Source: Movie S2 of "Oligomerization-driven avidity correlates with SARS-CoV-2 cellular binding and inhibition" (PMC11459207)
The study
The authors use mass photometry, a label-free optical method that detects single proteins by the light they scatter, to study how the trimeric SARS-CoV-2 spike protein interacts with its receptor ACE2 and with antibodies, in solution and on lipid membranes.

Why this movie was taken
It illustrates the membrane assay. There are no cells. Purified Omicron-variant spike (omSpike) is tethered by its 6xHis tag to a supported lipid bilayer in which 1% of the lipids carry an NTA(Ni) head group; the caption mentions no added ACE2 or antibody. There is no fluorescent label: grey level is median-subtracted optical contrast (scale -0.03 to +0.03), and contrast size relates to particle mass. Single panel, field 6.3 x 9.9 µm, scale bar 1 µm. Effective frame rate 270 Hz (about 3.7 ms per frame), 2,700 frames covering 10 s, played at 30 Hz (about nine times slower). The median window is 600 frames. The file copy has fewer distinct frames than its nominal count.

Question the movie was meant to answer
Can individual tethered spike proteins be detected on the bilayer, and how do their positions and contrast behave over time?

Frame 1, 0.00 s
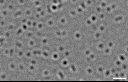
Purified Omicron spike trimers are anchored to a fluid lipid bilayer, a stripped-down stand-in for the membrane that carries spike on a virion or infected cell. Spike is normally held there by its own transmembrane segment. Here, histidine tags grip the nickel-bearing head groups of 1% of the lipids, so each protein should drift as its lipid anchors diffuse, possibly through several tags at once. A soluble spike trimer is known to weigh roughly 500 kDa, enough to scatter detectable light unlabelled. The assay asks whether single spikes can be followed, and whether their contrast, a proxy for mass, stays constant or shifts as they meet and associate. With no ACE2 or antibody mentioned, this is probably the baseline for spike alone.

At this moment the bilayer is already populated: roughly 80 proteins, somewhat over one per square micrometre, mostly resolve as separate spots. Because median subtraction removes anything stationary for much of its roughly 2 s window, these proteins are probably mobile. Most have similar moderate contrast, plausibly single trimers, while a few much darker ones are probably heavier assemblies. The elongated pairs are neighbours too close to separate optically, so one frame cannot distinguish binding from chance proximity.

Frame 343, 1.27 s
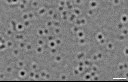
The tethered spikes are diffusing quickly in the plane of the bilayer, confirming the mobility inferred earlier. Within about 0.2 s their arrangement is already unrecognisable, and by now no spike can be matched to its starting position. Neighbours sit only about half a micrometre apart, so a diffusion coefficient near 1 µm²/s, typical of lipid-anchored proteins in other supported bilayers, would scramble them this fast. The histidine tags therefore probably hold spike to mobile lipids without pinning it to the glass. Following one spike would need the millisecond frames.

Spike density stays near 80 in the field, so any exchange across its edges or with solution roughly balances. Rows and close groups form and dissolve between successive moments, which favours chance encounters over lasting clusters. A minority of high-contrast proteins, seven or eight at both ends of the interval, moves too. These are probably small assemblies, though brief overlap of two trimers could mimic some of them.

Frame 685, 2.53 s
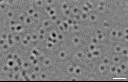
Most spike trimers keep mixing through the bilayer as before. Their contrast stays moderate and their density steady near 80, so the tethering appears stable, with no visible buildup of large clusters.

The heavier fraction fluctuates. Only one spike assembly now stands out strongly, with a few intermediate ones, against seven or eight at 1.27 s. Because the count also varies in between, exchange across the field edges and the separation of overlapping trimers probably explain it better than steady disassembly.

One very high-contrast particle near the lower left corner, though, can plausibly be followed from about 1.7 s, first along the lower edge and then up into view. It stays dark through nearly every step of about 0.02 s, whereas chance overlap of freely diffusing trimers should part within tens of milliseconds, so this is probably a durable oligomer or aggregate. It diffuses at roughly 1 µm²/s, about the trimer estimate, so it shows no sign of being slowed by gripping extra lipids.

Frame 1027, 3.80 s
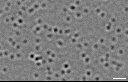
The spike layer remains in a dynamic steady state: trimers keep mixing across a fluid bilayer, still near 80 in the field and mostly of similar contrast. Sparse patches open and refill elsewhere within a few tenths of a second, so no lasting barrier or growing cluster organises them.

The heavy assembly in the lower left stays dark at each step until about 2.9 s, when it reaches the lower edge and no dark particle carries on nearby. It therefore probably left the field for the neighbouring membrane. Until then it moves at roughly 0.6–0.8 µm²/s, which so few steps cannot distinguish from a trimer.

About six high-contrast spikes are present now, so the heavy minority has risen again without a steady trend. Two sit side by side left of centre, but neither close contact nor strong contrast in this one frame proves binding. Lasting oligomers, entering assemblies and brief trimer overlaps could all contribute.

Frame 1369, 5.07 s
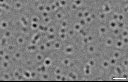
The spike layer is still at steady state, with about 80 mobile proteins, mostly of trimer-like contrast, rearranging completely between successive moments. The two high-contrast spikes that sat side by side at 3.80 s do not persist as a dark pair: about 0.02 s later the spots near their places are markedly weaker. This favours overlapping signals from several trimers over two stable complexes, although the partners cannot be tracked individually.

From about 4.3 to 4.9 s, a heavy particle at the lower left stays mostly dark, so it is probably a durable oligomer or aggregate. Its steps over about 0.02 s correspond to roughly 0.9 µm²/s, like a trimer; its small net shift probably reflects turning back at random, not extra grip on nickel lipids. Its contrast peaks midway, perhaps as another spike overlaps it.

A second heavy assembly comes in across the lower edge at about 4.86 s, while the first is still in view. It climbs more than 1 µm into the field by 5.07 s and stays dark at each step. Heavy assemblies can therefore arrive ready-made from neighbouring membrane.

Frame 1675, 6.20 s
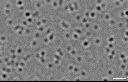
One heavy spike assembly lasts for the whole interval. The very high-contrast particle left of centre near the bottom at 5.07 s stays dark through every step of about 0.02 s, wandering through mid-field and ending just right of centre, about 3.3 µm away. Its signal holds near 2.4 times that of a typical trimer, allowing for clipping of the darkest contrast. Such steadiness for over a second argues against chance trimer overlap and for a durable oligomer or aggregate.

It diffuses at roughly 1 µm²/s, close to the trimer estimate. Extra mass in solution-facing protein should add little drag, since the viscous bilayer dominates friction; this assembly may therefore grip few additional lipids.

A second durable assembly, about as heavy and as mobile, appears at the upper right by about 5.1 s and reaches the right edge by 6.20 s. Another comes in across the upper edge at about 5.8 s. These arrivals raise the heavy minority above its earlier level, through exchange with neighbouring membrane rather than any association seen here. The other spikes, still roughly 80 to 90, keep reshuffling without visible growth of clusters.

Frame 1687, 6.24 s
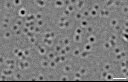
Over roughly 0.04 s the spikes move only about as far as they are spaced apart, so some can now be followed individually, as they could not at 0.2 s intervals. A well-separated spike left of centre shifts about 0.3 µm. The heavy assembly right of centre probably covers a similar distance, so mass still does not obviously slow it. Its identity is becoming less certain because a second dark particle now lies about 0.6 µm away, where two moderate spikes had been close together shortly before, perhaps now overlapping.

Left of centre, a dark, elongated particle gives way to several spikes of trimer-like contrast, so it was probably crowded trimers passing rather than a bound complex. The upper-left heavy assembly, by contrast, stays compact while moving about 0.4 µm, and its signal rises from a little over two trimers' worth to about three by the end. A second heavy assembly at the upper edge stays about 1 µm away, so it is not the cause. A trimer may have bound or merely come within the optical blur; this brief view cannot tell which.

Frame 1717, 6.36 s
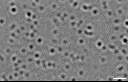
Sampling every 0.02 s separates lasting heavy spike assemblies from brief crowding. The assembly right of centre stays compact and dark throughout, drifting outward about 0.9 µm in steps of 0.1–0.2 µm. Its dark neighbour is replaced within 0.02 s by spikes of trimer-like contrast, so that was probably overlap. In mid-field, two dark spots at 6.30 s likewise give way to a loose ring of moderate spikes, which then disperses. Trimers therefore meet often but show no sign of staying together.

The upper-left assembly's added contrast lasts only about 0.02 s, so a trimer probably passed within the optical blur without binding. The second heavy assembly comes down from the upper edge. The two lie about 0.5 µm apart at 6.26 s and 1.2 µm apart by the end. Each carries about twice a trimer's signal, with brief rises that probably mark other spikes passing close.

At the right edge, a very heavy particle comes into view by 6.30 s and remains, supporting exchange with the neighbouring membrane.

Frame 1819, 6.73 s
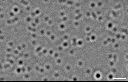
The durable heavy spike assemblies keep diffusing while trimers reshuffle around them, which strengthens the split between lasting oligomers and brief crowding. The assembly right of centre remains dark at every successive moment, moving about 0.1–0.6 µm per 0.06 s. That gives roughly 0.5 µm²/s, compatible with the earlier value given so few steps. The leftmost upper-left assembly also persists, with steps of 0.1–0.4 µm, but ends only about 0.2 µm from its start. A random walk can return this way, so this is no evidence of trapping.

Other dark spots last no longer than a moment or two. One left of centre at 6.48 s gives way to moderate spikes, and one toward the right at 6.61 s appears where several had gathered and is gone by 6.67 s, so both were probably overlap.

A very heavy particle at the lower edge by 6.61 s moves into view carrying about three trimers' signal, probably an aggregate arriving from neighbouring membrane. Its signal jumps to nearly five within 0.02 s at 6.72 s, making it the darkest in the field. So sudden a gain more likely means that a smaller spike assembly now overlaps it than that it grew. The heavy right-edge particle noted earlier can no longer be identified.

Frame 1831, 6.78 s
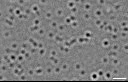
Spike trimers keep colliding and separating, and even the heaviest assembly shows that part of its contrast came from a passing neighbour. The very dark particle at the lower edge stretches into two lobes at 6.76 s and resolves by 6.78 s into a still-dominant assembly and a smaller partner about 0.5 µm away. Their separate signals roughly add up to the combined one just before, so the two were overlapping. Diffusion of weakly interacting neighbours explains this as well as dissociation does.

Toward the right, one dark spike gives way to moderate ones, while two trimers about 0.35 µm apart are replaced by a single dark spot. That convergence could be binding, but optical overlap is equally plausible until its lifetime is known.

The assembly right of centre probably continues, moving about 0.4 then 0.1 µm. The leftmost upper-left assembly also stays compact and dark, with steps of 0.2 and 0.1 µm, supporting a durable oligomer.

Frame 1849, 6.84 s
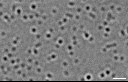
Collisions between spike trimers keep resolving within about 0.02 s, with no sign of binding. The dark spot toward the right, formed at 6.78 s when two trimers converged, gives way by 6.79 s to two moderate spikes about 0.4 µm apart, so it was most likely optical overlap. Elsewhere, a strong spot left of centre at 6.83 s has broken up by 6.84 s. Above it, two trimers 0.45 µm apart are replaced by one dark spot midway between them, probably another chance encounter.

At the lower edge, the heavy assembly stays the darkest in the field while its former companion drifts from 0.5 to about 1.1 µm away. They move independently, and the assembly stays very dark alone, which supports a durable oligomer or aggregate.

Both upper-left assemblies also persist. The leftmost moves only 0.1–0.2 µm per step and the other up to about 0.5 µm. The leftmost may grip more lipids, but four steps cannot establish this.

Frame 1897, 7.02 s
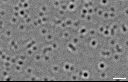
The durable heavy spike assemblies persist while brief crowding resolves, as before, and the bilayer's continuity beyond the field is now visible. The very dark assembly at the lower edge is gone by 6.90 s, and a similar one lies about 0.25 µm from that spot by 6.99 s, so it probably diffused out and back, although a second assembly could have replaced it. Its former companion, about 0.4 µm from another dark spike, separates from it to roughly 1.5 µm by 6.96 s and reaches the lower edge. The other stays dark alone, so their closeness was not stable binding.

The assembly right of centre and both upper-left ones can probably be followed throughout. The leftmost again takes the shortest steps (0.1–0.3 µm), roughly 0.4 µm²/s against 0.65 for the one right of centre. Extra lipid anchors would explain this, but six steps leave the difference tentative. The assembly right of centre looks elongated by 7.02 s, probably because an unresolved neighbour lies beside it.

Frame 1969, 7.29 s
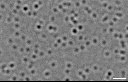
The durable spike assemblies continue random diffusion through the fluid bilayer, while trimer encounters keep resolving. The assembly right of centre is compact again by 7.07 s, so its elongation was probably a passing neighbour. It remains very dark in every step, at roughly 0.5 µm²/s. The leftmost upper-left assembly, with steps of 0.1–0.4 µm, gives about 0.45, so my suggestion of slowing by extra lipid anchors now has little support.

A second dark spike approaches the assembly right of centre from above and stays 0.4–0.7 µm away from 7.16 s. Their gap and orientation fluctuate, and even the smallest gap far exceeds spike's known size of tens of nanometres, so they are neighbours rather than a bound pair.

Near mid-field, a row of spikes merges into a dark spot at 7.11 s that loosens into moderate spikes by 7.24 s. This was probably crowding, although brief association cannot be excluded. The lower-edge assembly leaves view by 7.11 s, and a dark particle touches that edge at 7.20 s, probably the same one straying back.

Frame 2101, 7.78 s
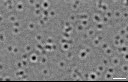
The spike assembly right of centre gives the clearest evidence of a durable, mobile oligomer in this interval. It stays dark at every step of about 0.02 s while drifting to mid-field, keeping a signal a little over twice a trimer's, at roughly 0.9 µm²/s. A second dark particle about 0.7 µm away at 7.70 s remains separately resolved, so it does not break the path. The lower-right assembly also stays dark while passing trimers, moving about 0.1–0.6 µm per 0.08 s, or roughly 0.4–0.6 µm²/s. These values are compatible, and neither shows confinement.

The neighbour that had stayed 0.4–0.7 µm from the first assembly is about 1.5 µm away by 7.53 s, if correctly identified, supporting the reading that they were never bound. The two upper-left assemblies can no longer be followed confidently: one reaches the upper edge and may have left.

A very dark particle left of centre at 7.78 s would need an unusually long step, about 1.5 µm, to be the one near the lower left at 7.70 s. Overlapping trimers may explain one or both. Total density remains near 80, without lasting clusters.

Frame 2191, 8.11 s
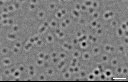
Two heavy spike assemblies probably persist through the whole interval, extending the evidence for durable oligomers. The mid-field one stays dark and compact while wandering about 1.4 µm to right of centre. Its steps of 0.15–0.75 µm per 0.06 s give roughly 0.9 µm²/s, and the lower-right one gives about 0.8. These values, close to the trimer estimate, weaken any idea that oligomers are held back by extra lipid anchors. Around 8.06 s several moderate spikes crowd the mid-field assembly, then rearrange within one step. They remain separately resolved, so its contrast does not depend on them.

The very dark particle left of centre at 7.78 s has no equally dark successor nearby by 7.83 s, supporting overlap. Another there at 7.94 s likewise gives way to moderate spikes.

By 8.11 s, four dark particles gather at the lower right. Two can plausibly be traced back through earlier moments, while the others may have entered from neighbouring membrane or be overlaps. At 0.5 µm or more apart, they are neighbours, not one complex, and their grouping may be chance.

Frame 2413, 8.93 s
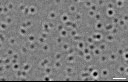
Spike assemblies that crowd together still separate by diffusion, with no sign of durable binding. At the lower right, three heavy particles sit about 0.5 µm apart at 8.25 s, but by 8.39 s the candidates there span about 1.2 µm. One continues rightward and is lost near the edge by 8.80 s, so the gathering at 8.11 s was probably chance.

The heaviest of them, the lower-right assembly, leaves the crowd carrying about three trimers' signal and keeps it to 8.93 s, moving at roughly 0.6–0.8 µm²/s. The one right of centre probably persists too, at about 0.7 µm²/s. Its signal weakens between 8.50 and 8.54 s but is back above twice a trimer's by 8.56 s. Interference with a close neighbour is likelier than loss and regain of mass, although a swap of identity there cannot be excluded.

The very dark particle at the upper right at 8.93 s has no equally dark predecessor nearby. It may have entered from neighbouring membrane or be an overlap. Most other spikes retain trimer-like contrast, with density near 80.

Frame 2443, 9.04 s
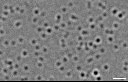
The heaviest spike assemblies outlast the encounters around them, again separating durable oligomers from brief crowding. The lower-right assembly stays compact and very dark at every moment, with steps of 0.1–0.3 µm per 0.02 s, roughly 0.6 µm²/s, and a signal near three trimers' worth. A spike at the lower edge accompanies it from 8.95 s, but their gap varies between about 0.45 and 0.8 µm, so they are probably unbound neighbours.

The assembly right of centre probably persists too, with steps of up to about 0.45 µm, or roughly 0.9 µm²/s, within the range of trimers and of its own earlier motion. A dark neighbour about 0.5 µm away at 8.95 s has no equally dark counterpart there by 8.97 s.

The very dark upper-right particle at 8.93 s has no comparable successor by 8.95 s, favouring overlapping trimers over an arriving oligomer. Likewise, a dark mid-field spot at 8.99 s gives way to weak, elongated signal by 9.01 s, consistent with crowded trimers separating.

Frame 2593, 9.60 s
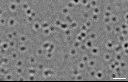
The spike layer ends this interval still mixing and without growing clusters, and its heaviest assembly is lost at the field's edge. The lower-right assembly keeps about three trimers' signal until it reaches the lower edge at about 9.09 s, where it can no longer be told from other particles crossing there. At 9.23 s two dark spikes lie nearby, about 0.45 µm apart. They give way to one very dark spot at 9.26 s and are separate again by 9.31 s, so this was probably another encounter without lasting binding. The compact assembly left there from about 9.37 s carries only about twice a trimer's signal. It is therefore probably a different, lighter assembly from the neighbouring membrane, although loss of a trimer from the first cannot be excluded.

The assembly right of centre is ringed by about six spikes at 9.14 s, yet most of that crowd has loosened by 9.23 s. It stays dark through each step to about 9.44 s, at roughly 0.9 µm²/s. At 9.46–9.50 s a second dark spike comes within about 0.5 µm, so the two could have been exchanged, and from 9.51 s several similarly dark candidates keep its identity ambiguous.

Dark particles at the upper and right edges at 9.60 s fit continuing exchange with neighbouring membrane. The loops and chains of spikes around sparse patches rearrange between moments, as expected from random diffusion.

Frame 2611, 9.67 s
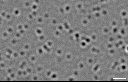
The heavy spike assemblies keep diffusing through the bilayer, but crowding now obscures them in places. The lower-right assembly stays compact and very dark until 9.64 s, with steps up to 0.3 µm. Its nearest candidate at 9.67 s, about 0.4 µm away, is weaker and elongated, consistent with interference from a close neighbour, although dissociation cannot be excluded. The compact, very dark particle nearer the right edge lies almost 2 µm away, too far for about 0.02–0.03 s. It more plausibly comes from an elongated signal close by, perhaps trimers that now overlap.

Right of centre, two dark spikes can plausibly be followed. The upper one takes steps of 0.1–0.3 µm, roughly 1 µm²/s. The lower one looks weaker at 9.64 s but very dark at 9.67 s, while a third dark candidate gives way to trimer-like contrast. Such swings without lasting clusters favour crowding over binding. The right-edge assembly reaches the border, continuing exchange with neighbouring membrane.

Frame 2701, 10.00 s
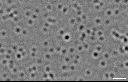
The spike layer ends as it began, a fluid population of mostly trimer-like proteins near 80 in the field, with no growing clusters. The lower-right assembly is compact and very dark again by 9.72 s and stays so to the end, moving about 0.05–0.7 µm per 0.06 s, roughly 0.9 µm²/s. Its weak, elongated signal at 9.67 s was therefore probably interference from a neighbour, not dissociation. A mid-field assembly, plausibly one of the dark spikes right of centre, can be followed from 9.72 s at a similar rate.

At the right, crowded spikes are replaced at 9.78 s by the darkest spot in view, but only weaker, elongated signals remain nearby at 9.83 s. Brief overlap is likeliest, although a passing aggregate cannot be excluded.

Overall, individual tethered spikes are detectable and mobile. Crowding makes their apparent contrast fluctuate, while a few probable oligomers remain heavy. Stable trimer–trimer binding was not evident.

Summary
Purified Omicron spike trimers hang by their histidine tags from nickel-bearing lipids and drift through a fluid bilayer. From 0.00 s about 80 proteins, somewhat over one per square micrometre, mostly scatter as probable single trimers. By 1.27 s their arrangement is unrecognisable, consistent with diffusion near 1 µm²/s. Their number stays at roughly 80–90 to 10.00 s, so tethering appears stable or losses are balanced.

Trimers repeatedly come within optical reach of each other and part. A dark spot formed as two converged at 6.78 s was replaced by two moderate spikes by about 6.8 s. A few heavy assemblies outlast such encounters. One enters across the lower edge at about 4.86 s, wanders to mid-field and right of centre, and probably remains there until at least 9.44 s, holding a little over twice a trimer's signal almost throughout. Another, at the lower right, keeps about three trimers' signal from about 8.4 s until it reaches the lower edge near 9.09 s; the assembly seen there later is lighter and probably a different one. Both are plausibly oligomers or aggregates and move at roughly 0.5–1 µm²/s. The heavy minority rises between about 5 and 7 s, at least partly because assemblies enter across the edges. No cluster visibly grows.

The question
The movie answers it partly. Individual mobile proteins are clearly detectable without a label, as the separated spots at 0.00 and 10.00 s show. Positions change by lateral diffusion: single spikes can be followed over tens of milliseconds (6.20–6.24 s), but crowding breaks trimer identity over 0.2 s. Most spikes keep a moderate contrast, while a heavy minority stays dark, as at 6.84 and 8.11 s. Other swings probably reflect overlap or interference between neighbours: at the lower edge at 6.72–6.78 s, a signal near five trimers resolves into about three plus two. At this density, chance overlap of trimers that ignore each other would produce a large share of the dark spots seen at any one moment, so persistence is better evidence of an oligomer than darkness. The displayed contrast saturates at about twice the trimer's, so heavier signals are estimates. Without a mass calibration, contrast cannot establish stoichiometry. Median subtraction hides immobile spikes, and very brief binding cannot be excluded.

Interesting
1. Heavy assemblies persist for a second or more, one probably for over four, without ACE2 or antibody, and keep distinct signals of roughly two to three trimers. They could be oligomers already present in the purified protein, or aggregates formed on the membrane. They are scarcer in the companion recording of stabilised wild-type spike at similar density, which argues that they belong to this sample rather than to crowding. Persistence is fairly sure; composition and origin are not. Calibrated mass measurements of the same preparation in solution, then over time on sparsely covered bilayers, would test this.

2. Heavy assemblies diffuse about as fast as trimers. They may engage few extra lipids, since membrane drag should dominate. By contrast, heavy particles in the companion recordings with ACE2 or antibody move at only about 0.4–0.5 µm²/s, and dynamin oligomers on bilayers slow in proportion to subunit number (PMC8490153). Confidence is moderate, because only a few assemblies could be followed. Full-rate tracking by contrast class, with varied NTA lipid fraction and tag number, would test it.

3. Spike trimers meet often yet show no evident lasting association, and close neighbours are no commoner than expected for particles that do not interact. Omicron spike alone may self-associate only weakly on a membrane, making any later crosslinking by ACE2 or antibody easier to recognise. Confidence is moderate for lasting complexes, low for brief ones. Encounter lifetimes at the full frame rate, repeated with dimeric ACE2 or bivalent antibody, would test it.

